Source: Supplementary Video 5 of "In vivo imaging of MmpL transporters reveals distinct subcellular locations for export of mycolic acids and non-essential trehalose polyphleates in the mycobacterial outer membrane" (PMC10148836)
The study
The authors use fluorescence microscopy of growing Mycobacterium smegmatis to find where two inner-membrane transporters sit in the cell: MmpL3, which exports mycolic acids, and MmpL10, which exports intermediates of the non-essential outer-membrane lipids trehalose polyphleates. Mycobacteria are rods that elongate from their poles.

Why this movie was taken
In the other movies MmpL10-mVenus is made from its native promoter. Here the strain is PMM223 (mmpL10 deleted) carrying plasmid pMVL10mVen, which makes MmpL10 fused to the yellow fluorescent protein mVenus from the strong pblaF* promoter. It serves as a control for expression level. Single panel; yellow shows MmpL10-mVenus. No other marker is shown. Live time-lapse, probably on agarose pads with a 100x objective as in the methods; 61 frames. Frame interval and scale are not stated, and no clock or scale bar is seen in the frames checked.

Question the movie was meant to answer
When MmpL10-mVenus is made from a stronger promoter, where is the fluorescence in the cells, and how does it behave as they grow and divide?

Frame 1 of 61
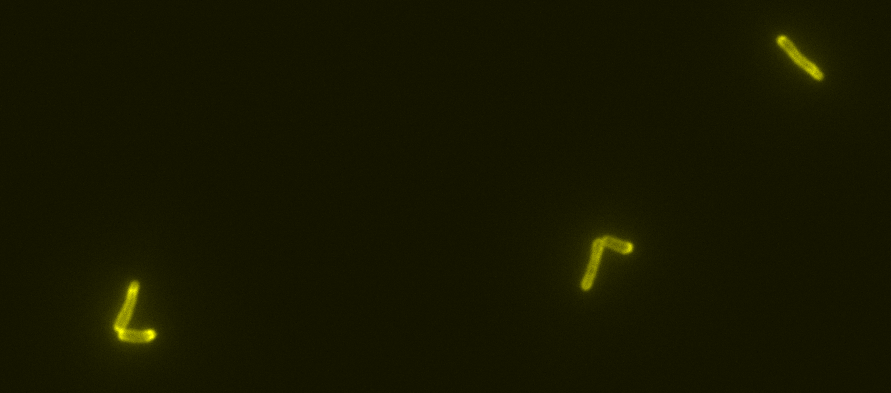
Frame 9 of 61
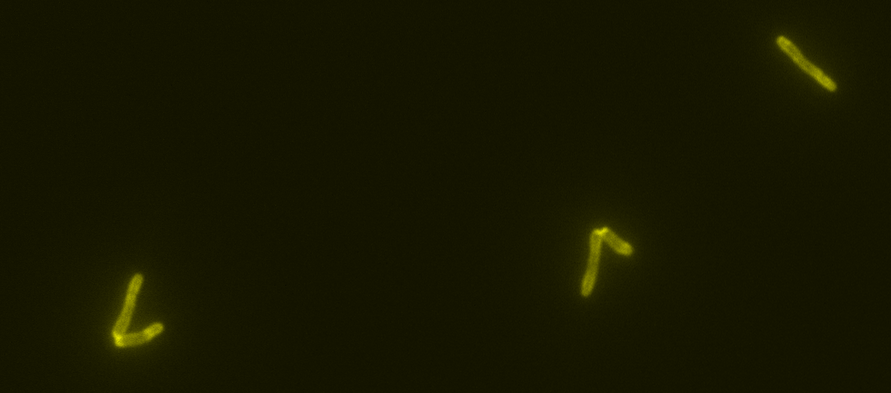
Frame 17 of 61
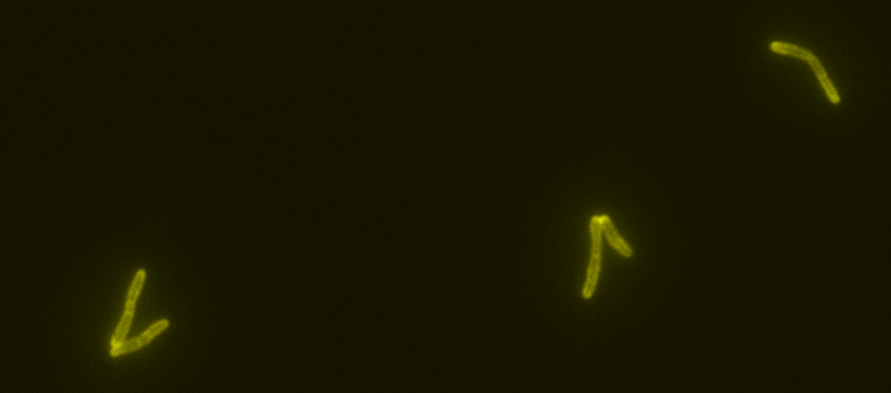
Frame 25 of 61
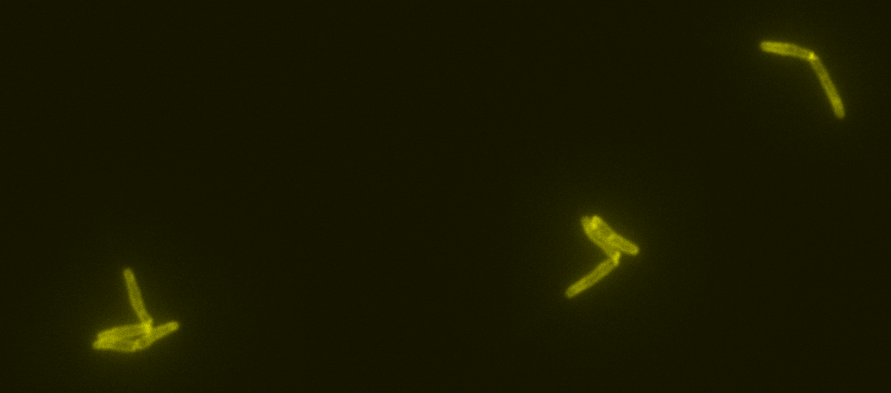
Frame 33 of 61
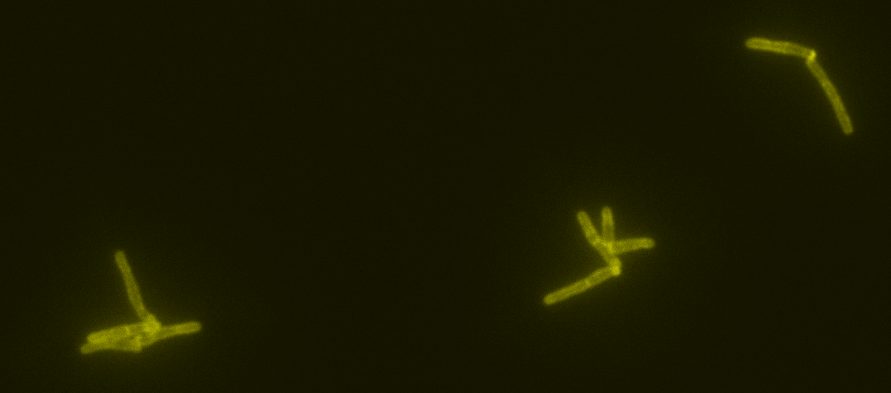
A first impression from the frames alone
The bright MmpL10 patch left behind by the growing tip coincides with the future division site. Seen: at frame 1 each lower sister has a bright MmpL10-mVenus patch at or just behind its outer tip. As the tip extends, the patch stays at a nearly constant distance from the sister junction. The later cross-band and kink (longer sister frames 17-18, short sister frames 20-21) lie at nearly that same distance, by eye within about a tenth. The notes describe the left-behind patch and the cross-bands separately but do not link them. Inference: nearly all first-cycle growth is at the old pole, so the inner daughter inherits the old envelope and the outer daughter is built mostly from new envelope. The patch may also mark an inherited envelope feature later used for septation. Established: in M. smegmatis, division sites have been linked to inherited surface wave troughs. A plain alternative is geometric: one-ended growth to about double length followed by mid-cell division puts the septum at the birth tip without any causal mark. The single rod does not clearly show the same match, possibly because it was already further into its cycle.

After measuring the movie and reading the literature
Left-behind bright patch misses the division site
A bright band of a lipid transporter does stay put in the cell side while the bacterial tip grows past it, but in all three cells where both could be measured the cell then divided near its middle, at a separate place, so the band does not mark the future division site.

The claim that the patch marks the division site failed its main test: in 3 of 3 cells where both were resolved, patch and septum are separate. A wall label or surface-topography test cannot be run on these movies.

Mycobacteria lengthen at their tips, so anything fixed in the side wall should keep its place while the tip moves away. In both lower sisters the patch does this. Measured from the sister junction it lies at 41.8 +/- 0.7 px and 27.9 +/- 0.9 px through frames 1-17, while the tips advance about 24 and 18 px.

The division band then appears as a second peak nearer the junction. In the long sister, frames 14-17, the patch is at 40.5-42 px and the band at 30.5-32 px; in the short sister, frame 17, they are at 28.5 and 17.5 px. Both are on one trace, so uncertainty in the junction cannot make the gap. A second tracing through the V-snap puts the kink at the inner band and leaves the patch inside the outer daughter.

The septum is at 0.54 of the length from the old pole in both cells; the patch is at 0.42 and 0.38. In the native-promoter movie, where Wag31 marks the septum, one of two sisters has a faint left-behind patch 12.5-13 px outboard of the septum in frames 10-12; the other has no clear patch and septates normally. MmpL3 stays 4-5 px from the tip edge in 2 of 2 cells.

One cell speaks less clearly. In the upper-middle short sister no separate septal peak is resolved while the patch is clear, and late, overlapped frames suggest a gap of only 6-9 px. Two other starting cells have no discrete patch. The result therefore covers three cells, not the strain.

The ordinary reading, inferred, is geometric: growth mainly at the old pole leaves the former tip in the side wall, and mid-cell division lands in the same general region. Mid-cell placement in M. smegmatis is published (PMC3438161), as is the use of old wall marks as references for pole growth (PMC6978421). The source paper reports redistribution to the side wall and a weak septal band, but does not describe a persistent patch or link one to division.

What is left is modest: an MmpL10 patch that stays still for most of a cycle in two cells, faintly in a third. Why is untested. Anchoring through the predicted wall-spanning tube and static cleaved or aggregated fusion protein, a caution the authors raise, are both open. Time and scale are not stated.

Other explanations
(a) Patch is the future septum site (first reader). For: rough proximity; one unresolved cell. Against: two peaks 10-11 px apart in 2 of 2 named cells, patch persists in the outer daughter. Likelihood 0.03. 
(b) The septum is set at a fixed offset inboard of the inherited old-tip mark. For: gaps of 10-13 px in three cells before the snap. Against: the ambiguous cell suggests 6-9 px, mid-cell placement fits equally, a patch-free sister divides normally. Likelihood 0.05. 
(c) Patch is a static aggregate or cleaved fusion protein and not working transporter. For: immobile; authors note partial cleavage and probable overexpression. Against: a faint version with the native promoter; contrast falls with time (long 1.53 to 1.18). Likelihood 0.3; compatible with the main conclusion. 
(d) Tracing error creates the gap. Against: both peaks on one trace and a second tracing agrees. Likelihood 0.02.

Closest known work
Nearest: PMC3438161 (opened), septum placed at mid-cell in M. smegmatis with unequal growth from the tips; same as the septum behaviour here, no lateral patch. 
PMC6978421 (opened in passages): labelled old wall and AFM features as fixed fiducials for pole growth, old-pole-dominant growth; same logic, but not MmpL10. It cites Eskandarian 2017 and Odermatt 2019 on wave troughs and division, which the search did not find and I did not open. 
PMC12183618 (opened in passages): MmpL10 trimer model with a wall-spanning tube; a possible reason for immobility, no live tracking in those passages. 
Left as new: only the stationary MmpL10 patch in 2 (plus 1 faint) cells; nothing new about division-site choice.

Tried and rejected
Junction-aligned kymographs of all five starting cells; ridge traces through the V-snap in both lower sisters; Wag31 as septum marker for S4; MmpL3 as a tip-following contrast. The upper-middle long sister and the rod have broad end signal without a discrete left-behind patch, so they cannot test coincidence. The upper-middle short sister was re-measured to frame 26 and stays ambiguous: its straight-line traces partly leave the cell after frame 20 and a neighbour lies alongside. Unreliable septum peaks (short sister frames 14-15; upper-middle short sister) were not used. Fluorescent D-amino acid, AFM and FRAP tests cannot be run here.

